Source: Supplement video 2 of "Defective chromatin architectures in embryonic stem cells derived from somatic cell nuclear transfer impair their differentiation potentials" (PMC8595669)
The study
The authors derive mouse embryonic stem cell lines from fertilized blastocysts (fESCs; lines F35 and F40) and from cloned blastocysts made by injecting cumulus cell nuclei into enucleated oocytes (ntESCs; lines NT5 and NT6). They compare chromatin accessibility, 3D genome organization and differentiation between the two kinds of line.

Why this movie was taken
It is one of four movies of day 10 embryoid bodies (EBs), one per line, from an EB differentiation test. This one shows F40, a female fertilized-embryo line from C57BL/6 x DBA/2 mice, with no overexpression construct. Single panel, apparently transmitted light; no fluorescent marker is mentioned. One EB fills most of the field and is cut off at the frame edges. The printed scale bar reads 100 pixels, not a physical length. Frame interval and total duration are not given; there is no clock, and some of the 97 frames are duplicates.

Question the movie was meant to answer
Does a day 10 EB from this line show spontaneous contraction or not, and if there is any movement, where is it and does it repeat?

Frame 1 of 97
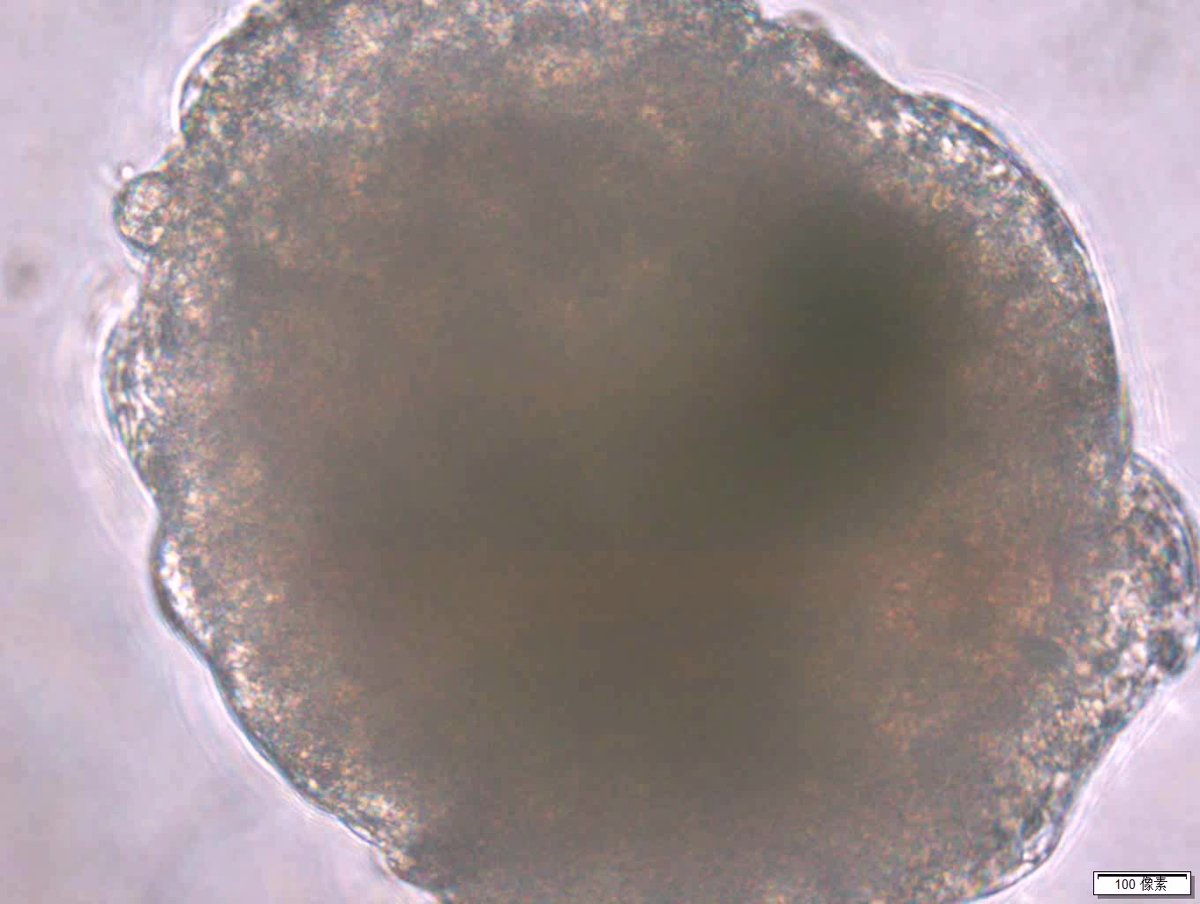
An embryoid body is a ball of embryonic stem cells that, once released from self-renewal conditions, differentiates into a disordered mix of all three germ layers. In other mouse EBs an outer layer of primitive endoderm often wraps the surface, and mesoderm inside can yield cardiomyocytes from about day 7 to 10. These early heart cells fire on their own: pacemaker currents and calcium release from internal stores drive actin-myosin shortening, and gap junctions spread each beat to coupled neighbours, so a patch twitches rhythmically and drags passive tissue with it. The movie asks whether F40, a fertilized-embryo line, has made such a working patch by day 10.

At this moment the EB is a large, compact and probably living aggregate. Its smooth, refractile border suggests a cohesive surface epithelium, and it bulges into several lobes, including a bulkier one on the flank shown in the close-up, where granular or vesicle-rich cells are resolved. The thick interior transmits little light; its darkest zone could be denser tissue or dying cells in a poorly oxygenated core, which this view cannot separate. Nothing here identifies cardiomyocytes, and one still frame cannot show beating; repeated, local displacement of tissue would.

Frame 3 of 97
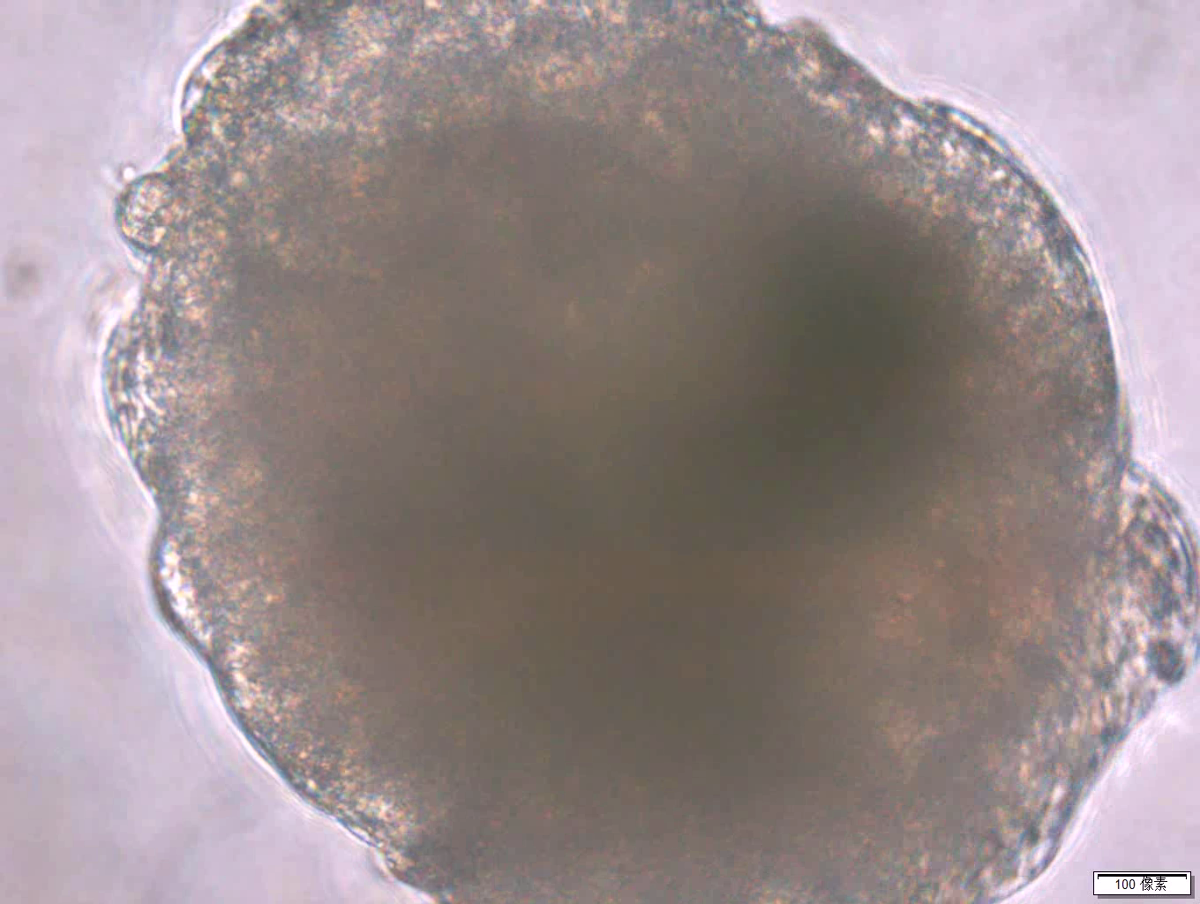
The EB's lobed flank makes a sudden movement, most likely the recoil of tissue that was already shortened when the movie opened. The flank is displaced and still at first, then shifts within a single frame step. The dark cell and the granular cells below it slide away from the lobe, down the flank and slightly outward, and the grains smear into short streaks because they travel during the exposure. The dark spot just inside the flank begins to fade. The border above the lobe shifts in the same sense but less, while the opposite margin and its small bud barely move.

Tissue letting out rather than drawing in fits relaxation of a coupled group of cardiomyocytes: calcium is probably being pumped back into stores, myosin lets go of actin, and stretched neighbours and matrix spring back. Such an uneven shift is too fast for growth or cell crawling. The cells that generate the force cannot be identified and may lie deeper than the tissue that moves most. Simple drift would carry both sides together, though a nudge that pivots the EB remains possible. One displacement is not yet a beat; repetition would make the case.

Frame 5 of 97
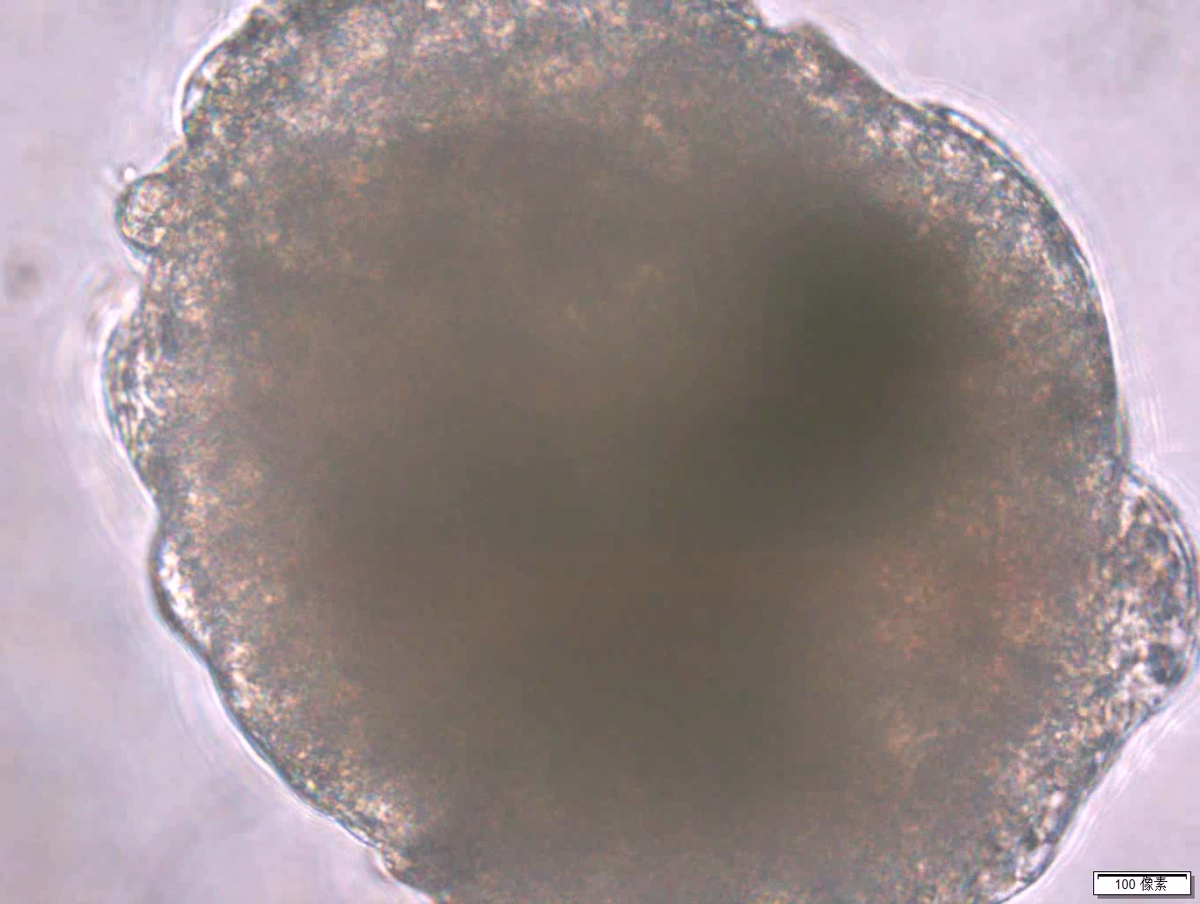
The recoiling flank comes to rest, so this was a brief mechanical event rather than a slow change of shape. At frame 3 about a fifth of the displacement was left; one frame later only a few percent remains, and by now none can be seen. The granular cells below the lobe go from streaks back to distinct grains, and the dark cell, which stood out at the margin, now sits inside a rounder lobe outline. The opposite margin and its bud stay put throughout, which weakens the idea of whole-EB drift.

A fast return that slows as it nears its end fits the close of a cardiomyocyte twitch: calcium is probably being cleared from the cytoplasm, most myosin has released actin, and the last tension is let out as stretched neighbours and matrix settle. The start of that shortening was not recorded, so this could still be a passive rebound from an outside push. A new pull in the same place is needed to show beating.

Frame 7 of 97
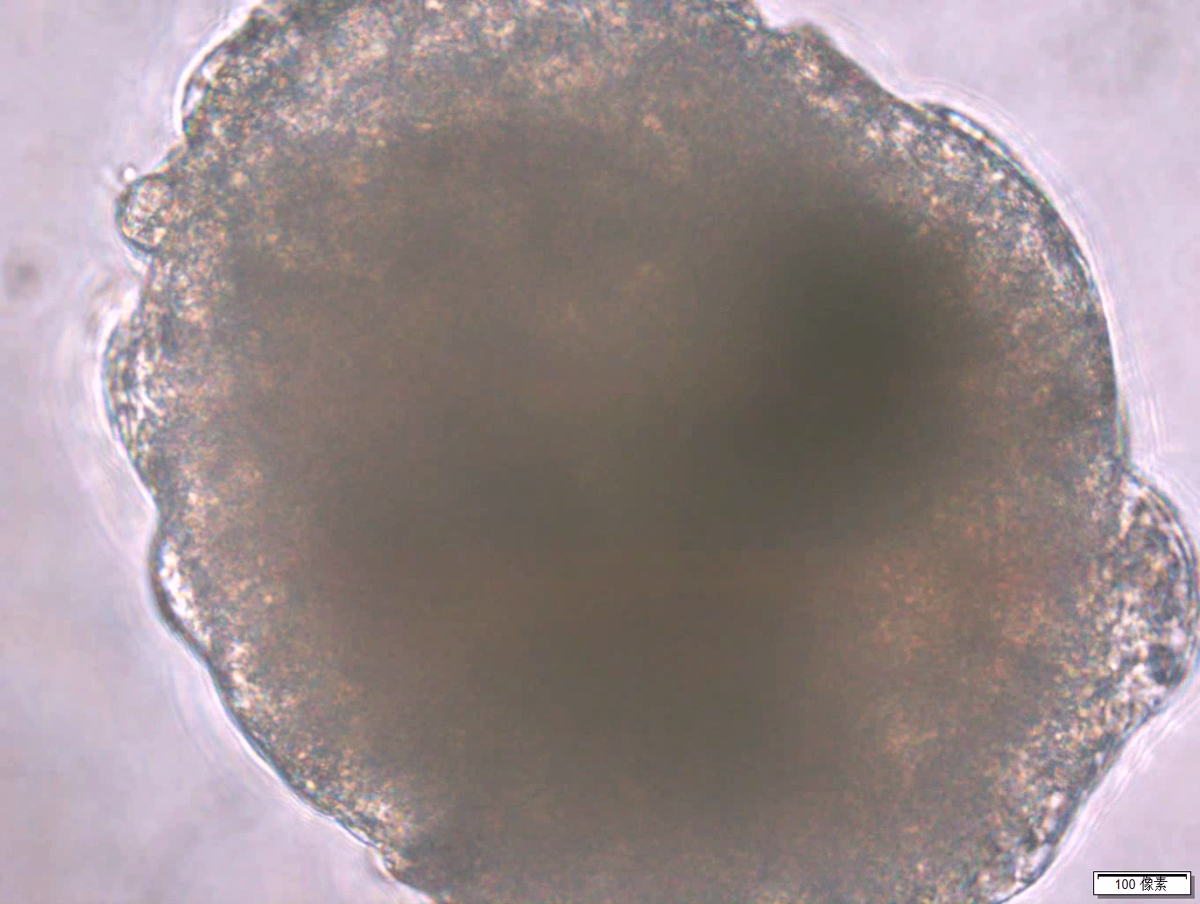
The EB stays mechanically quiet over this interval. The lobe, its dark cell and the granular cells below it hold their positions, and the opposite margin and bud are equally still. The flank's tissue has therefore settled after its recoil; any remaining creep is only a percent or two of the earlier displacement.

If the EB began the movie in a cardiomyocyte twitch, this pause is probably the resting phase between beats. Calcium would be low and myosin largely detached from actin, while pacemaker currents slowly bring the membrane back toward firing threshold. The steady position after a decelerating return makes a relaxed flank more likely than one held in shortening, but with no known frame interval the length of the rest cannot be given in time. The stillness also fits a single passive nudge that has ended, so rhythmic beating remains unproven.

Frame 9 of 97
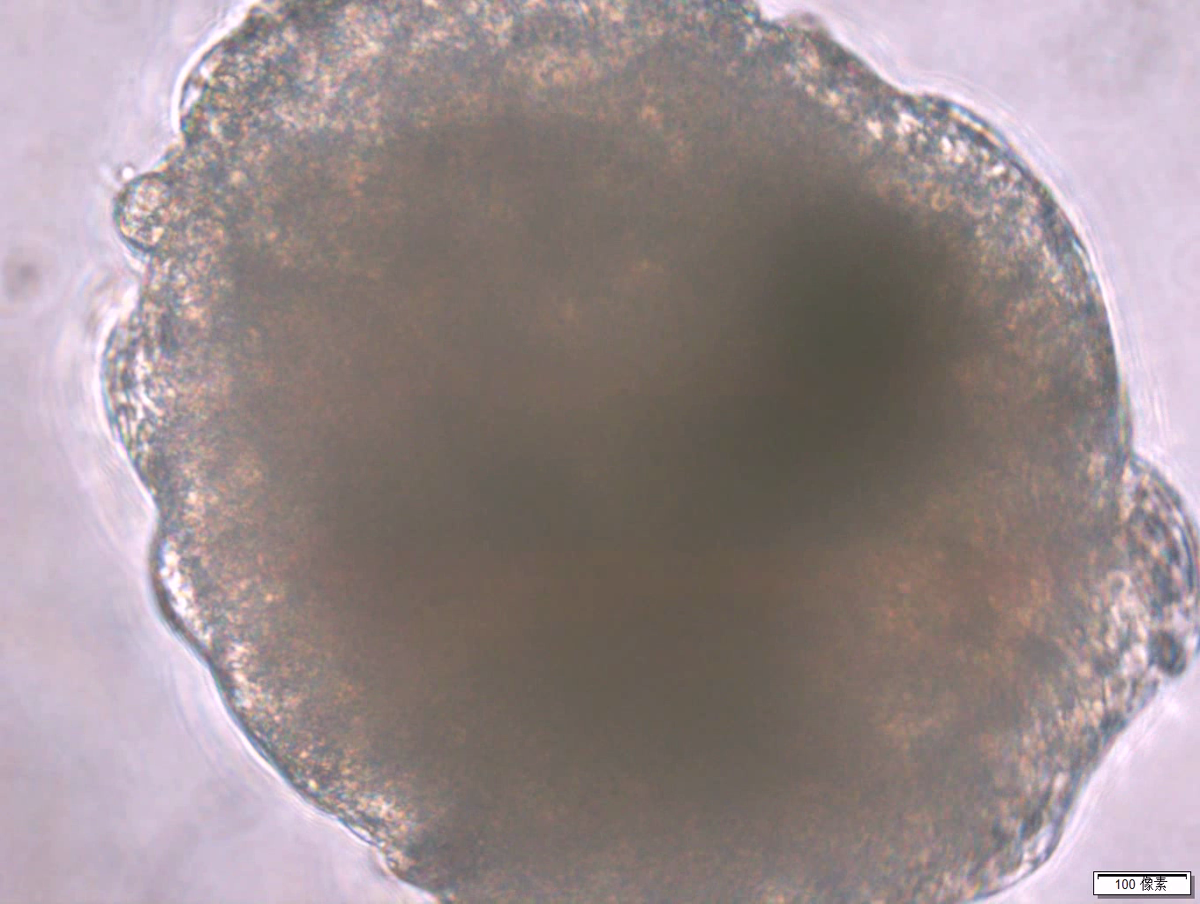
The lobed flank is drawn up again, so the EB now shows a repeating movement, most likely the beat of a cardiomyocyte patch. This is the first shortening caught as it starts: the tissue is at rest at frame 8 and has covered about three quarters of the opening displacement one frame later. The dark cell again stands out at the lobe's edge, the dark spot inside the flank returns, and the granular cells below the lobe draw into streaks because they are still moving. The border above the lobe shifts the same way by about a third as much, while the opposite margin and its bud hardly move.

Return toward the shape seen at the start shows that the movie opened in a shortened state and that the quiet phase in between was relaxation. A single nudge is now unlikely. Underneath, pacemaker cells have probably reached threshold again, and a calcium rise spread through gap junctions restarts actin-myosin shortening. The force source remains unseen and may be deep. Two displaced episodes show recurrence; more are needed to judge regularity.

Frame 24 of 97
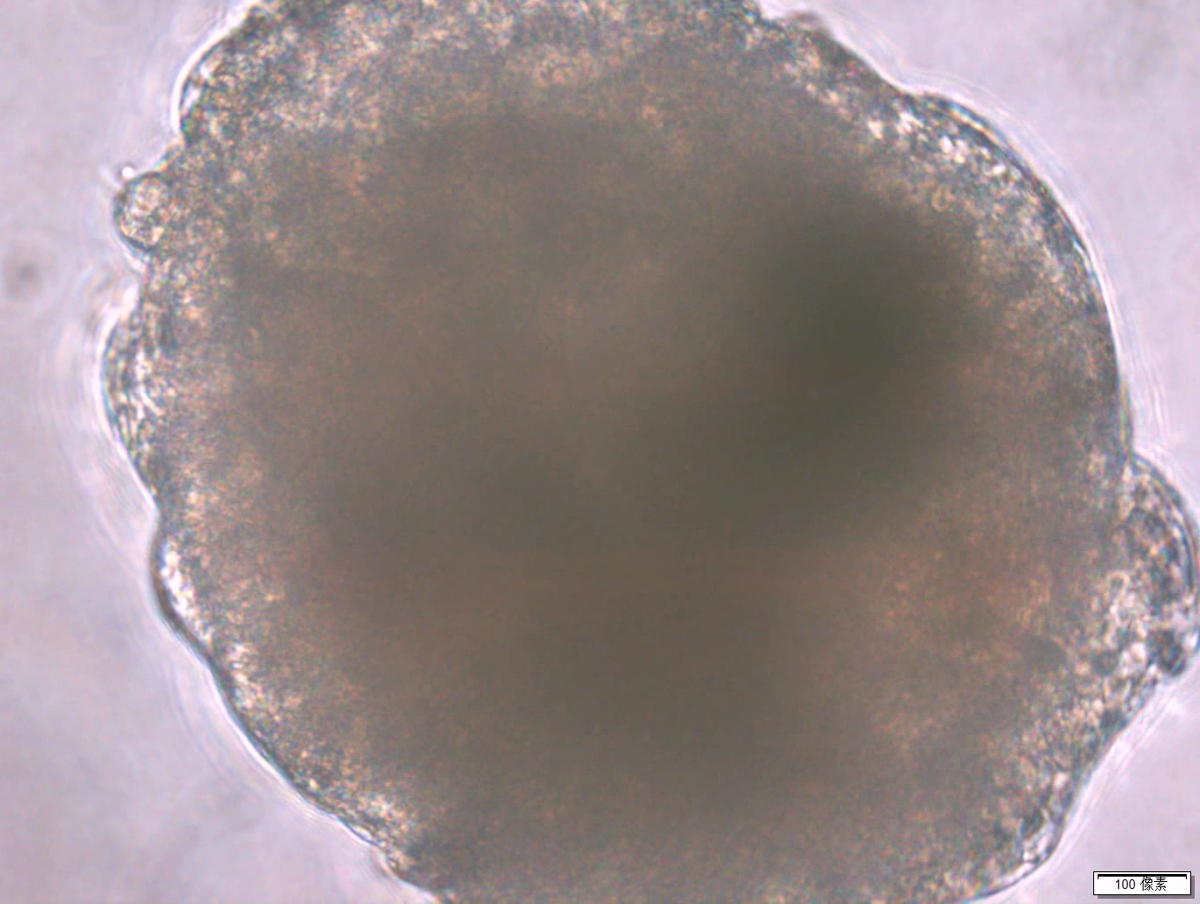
The EB keeps beating at the same site. The lobed flank is pulled at least twice more, with the granular cells below the lobe streaking, sharpening and then holding still before the next streak. Pulls begin near frames 9, 16 and 23, about seven frames apart, regular enough to suggest a cardiomyocyte patch with its own pacemaker, although duplicated frames make the rhythm approximate and no rate can be given. This recurrence makes accidental nudging unlikely.

Each cycle is a brief twitch followed by a longer rest, as expected if calcium rises quickly, drives shortening and is cleared before pacemaker cells fire again. In the current frame the grains are fairly sharp but the flank is displaced as far as at frame 1, probably near peak shortening, when motion briefly stops. A dark spot just inside the flank shows during pulls and fades at rest, so tissue probably also shifts in depth.

The lobe and the nearly still opposite margin keep their overall form, so beating causes no visible lasting deformation. The force-producing cells remain unidentified.

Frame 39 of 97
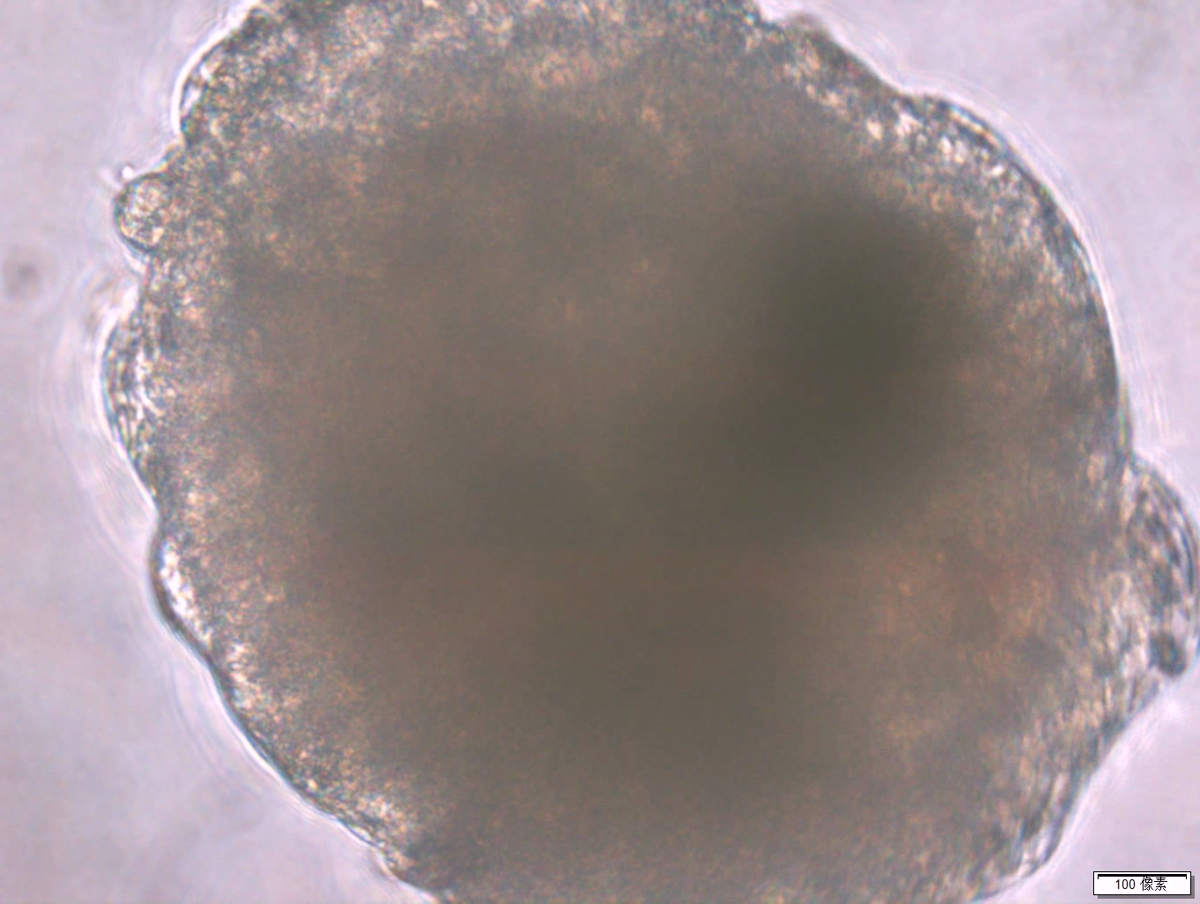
The EB keeps beating from the same flank without visible fatigue or spread. The granular cells below the lobe are displaced at one beat's peak, which the file repeats as a single image at frames 30 to 32, then fall back almost to rest within two frames, lie still for about five, and streak as the next pull begins. Peaks and onset are about seven or eight frames apart, close to the earlier spacing, so the pacemaker probably holds a steady rhythm; the repeated image should not be read as a longer contraction.

The streaks run along the flank, and the grains shift toward the lobe and slightly inward, suggesting that the shortening tissue lies on that side or deeper. They smear more at the start of the pull than late in the return. Probably calcium release starts shortening abruptly, while calcium pumping and elastic recoil undo it more gradually, though coarse sampling limits this.

Between beats the lobe and granular flank return to the same form, so the load is borne elastically. At the peak the granular flank is displaced by about 2% of the EB's width and the border above the lobe by about half as much in the same direction, while the far margin and bud stay nearly still: movement is strongest at the flank but fades across the EB rather than stopping at the lobe.

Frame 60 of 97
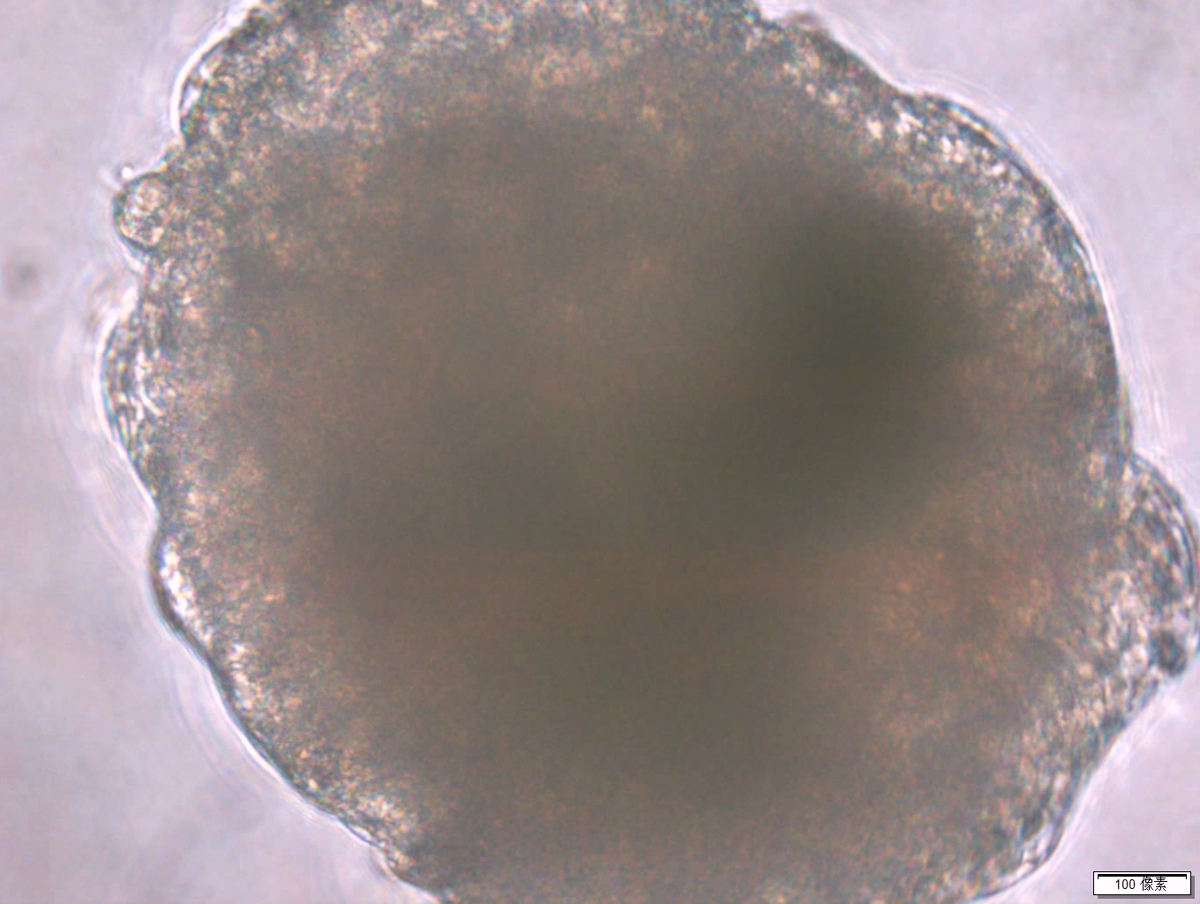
The EB is still beating from the same flank, with further pulls peaking near frames 47 and 55 and another under way now; their full displacements match earlier ones, so the contractile patch shows no sign of fatigue or spread. In the latest full cycle, the granular cells below the lobe streak abruptly along the flank at frame 54, sharpen in a displaced position one frame later, fall most of the way back by the next, then rest before shifting again at frame 60. The two preceding onsets are seven to eight frames apart. The shorter gap before frame 60 is probably a recording effect, since every tenth frame in this file stands in for missing ones, so it is no evidence that the pacemaker sped up.

In the current frame the tissue is caught late in its pull, at about four fifths of full displacement, with the grains drawn along the flank and inward. Shortening therefore probably draws the flank toward deeper tissue as well as toward the lobe.

The lobe and its dark cell return to the same resting shape, and the far margin and bud stay still. Passive tissue thus keeps recoiling elastically, as expected if each calcium rise is cleared before the next.

